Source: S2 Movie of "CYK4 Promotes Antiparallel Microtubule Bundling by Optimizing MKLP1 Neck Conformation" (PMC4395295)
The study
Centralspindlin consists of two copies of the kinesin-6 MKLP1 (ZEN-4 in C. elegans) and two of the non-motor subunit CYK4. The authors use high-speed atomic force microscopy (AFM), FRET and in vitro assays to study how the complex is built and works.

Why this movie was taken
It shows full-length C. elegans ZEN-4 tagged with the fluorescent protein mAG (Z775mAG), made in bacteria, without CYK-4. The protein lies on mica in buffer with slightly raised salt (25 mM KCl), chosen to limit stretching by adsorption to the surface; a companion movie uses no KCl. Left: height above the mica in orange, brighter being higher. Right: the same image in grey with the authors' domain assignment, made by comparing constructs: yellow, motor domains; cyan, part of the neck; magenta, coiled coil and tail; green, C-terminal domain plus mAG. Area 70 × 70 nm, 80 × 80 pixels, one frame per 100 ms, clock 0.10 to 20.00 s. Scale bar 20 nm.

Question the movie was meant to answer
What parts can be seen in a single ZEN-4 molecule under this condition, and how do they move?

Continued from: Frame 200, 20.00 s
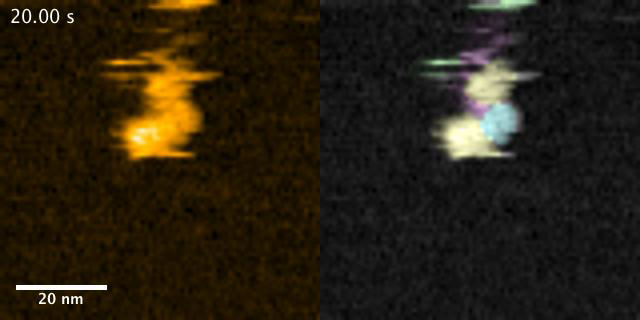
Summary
ZEN-4 works as a dimer: two motors hang on neck segments that converge on a coiled coil, which leads to two C-terminal ends carrying mAG. Here, without microtubules or CYK-4, those parts moved about loosely. The motors were typically about 13 nm apart, and mostly 8–19 nm. They repeatedly closed and parted, merging around 0.90, 7.20, 10.80, 17.70 and 19.50 s and reaching about 24 nm at 14.40 s. Often one motor stayed nearly still while its partner swung, as at 15.30–15.50 s, suggesting separate hinges. The tail flipped from one side of the motors to the other within 0.1 s at 7.00–7.10 s while one motor stayed in place, and swung again at 8.30 and 13.10 s. It lay end to end at 4.70 and 13.90 s, each time for a single frame. The C-terminal ends were the most mobile, mostly streaks but sometimes paused globules (1.40, 9.00, 13.90, 15.30 s); from about 8.80 to 9.90 s one end kept to, or kept returning to, one spot on the mica. The layout was too scrambled or compact to assign in about a dozen frames (such as 7.40–7.60 and 10.60 s), but always recovered. No arrangement lasted. Thermal motion on weakly adhesive mica probably explains this, with possible tip pushing or drift; there was no sign of directed stepping.

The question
The movie answers partly. Two motor domains are clear in many frames, with the neck between them as a low bridge (12.20 s) or a separate globule (14.40, 16.90, 19.30 s). Other work reports that part of the MKLP1 neck is folded and keeps the heads near 13 nm apart (PMC7876049), which agrees with the usual spacing here. The coiled coil is clearest at 4.70 and 16.90 s, and two C-terminal globules at 1.40 and 13.90 s. The motors pivot around the neck, while the tail swings and its ends move faster still. Less certain are which identical motor moved, whether every C-terminal streak is a separate end, and the boundaries in merged or scrambled frames (10.30, 17.00 s). Labels rest partly on comparison with other constructs, many motions outrun the scan, and brightness cannot be compared as height between frames. CYK-4's effect cannot be judged here.

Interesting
1. The motors repeatedly touch and part. This could be chance collision of tethered heads or a weak attraction. I am confident of reversible closeness, but not of binding. In the low-salt companion movie the usual spacing is the same, about 13 nm, but the motors never come closer than 10 nm, as they do in about one frame in six here; firmer adhesion probably holds them apart there. Spacing distributions across many molecules, salt levels and motor-surface mutants, checked by single-molecule FRET in solution, would separate these.

2. The two C-terminal ends are separately mobile, about 10–20 nm apart. The low-salt companion shows them as two distinct globules in most frames, so I am confident of two separate ends. Flexible linkers could let each end search for partners independently; I am less sure of that function. Shortening the linkers, removing mAG, or labelling only one chain's end in a heterodimer would test it.

3. One motor often acts as the pivot, but around 9.50–9.90 s a C-terminal globule stayed put while the motors slid. Adhesion may therefore pass between domains and shape the apparent flexibility. I am fairly sure. Varying salt, mica charge, scan direction and tip force would show how much motion belongs to ZEN-4 itself.

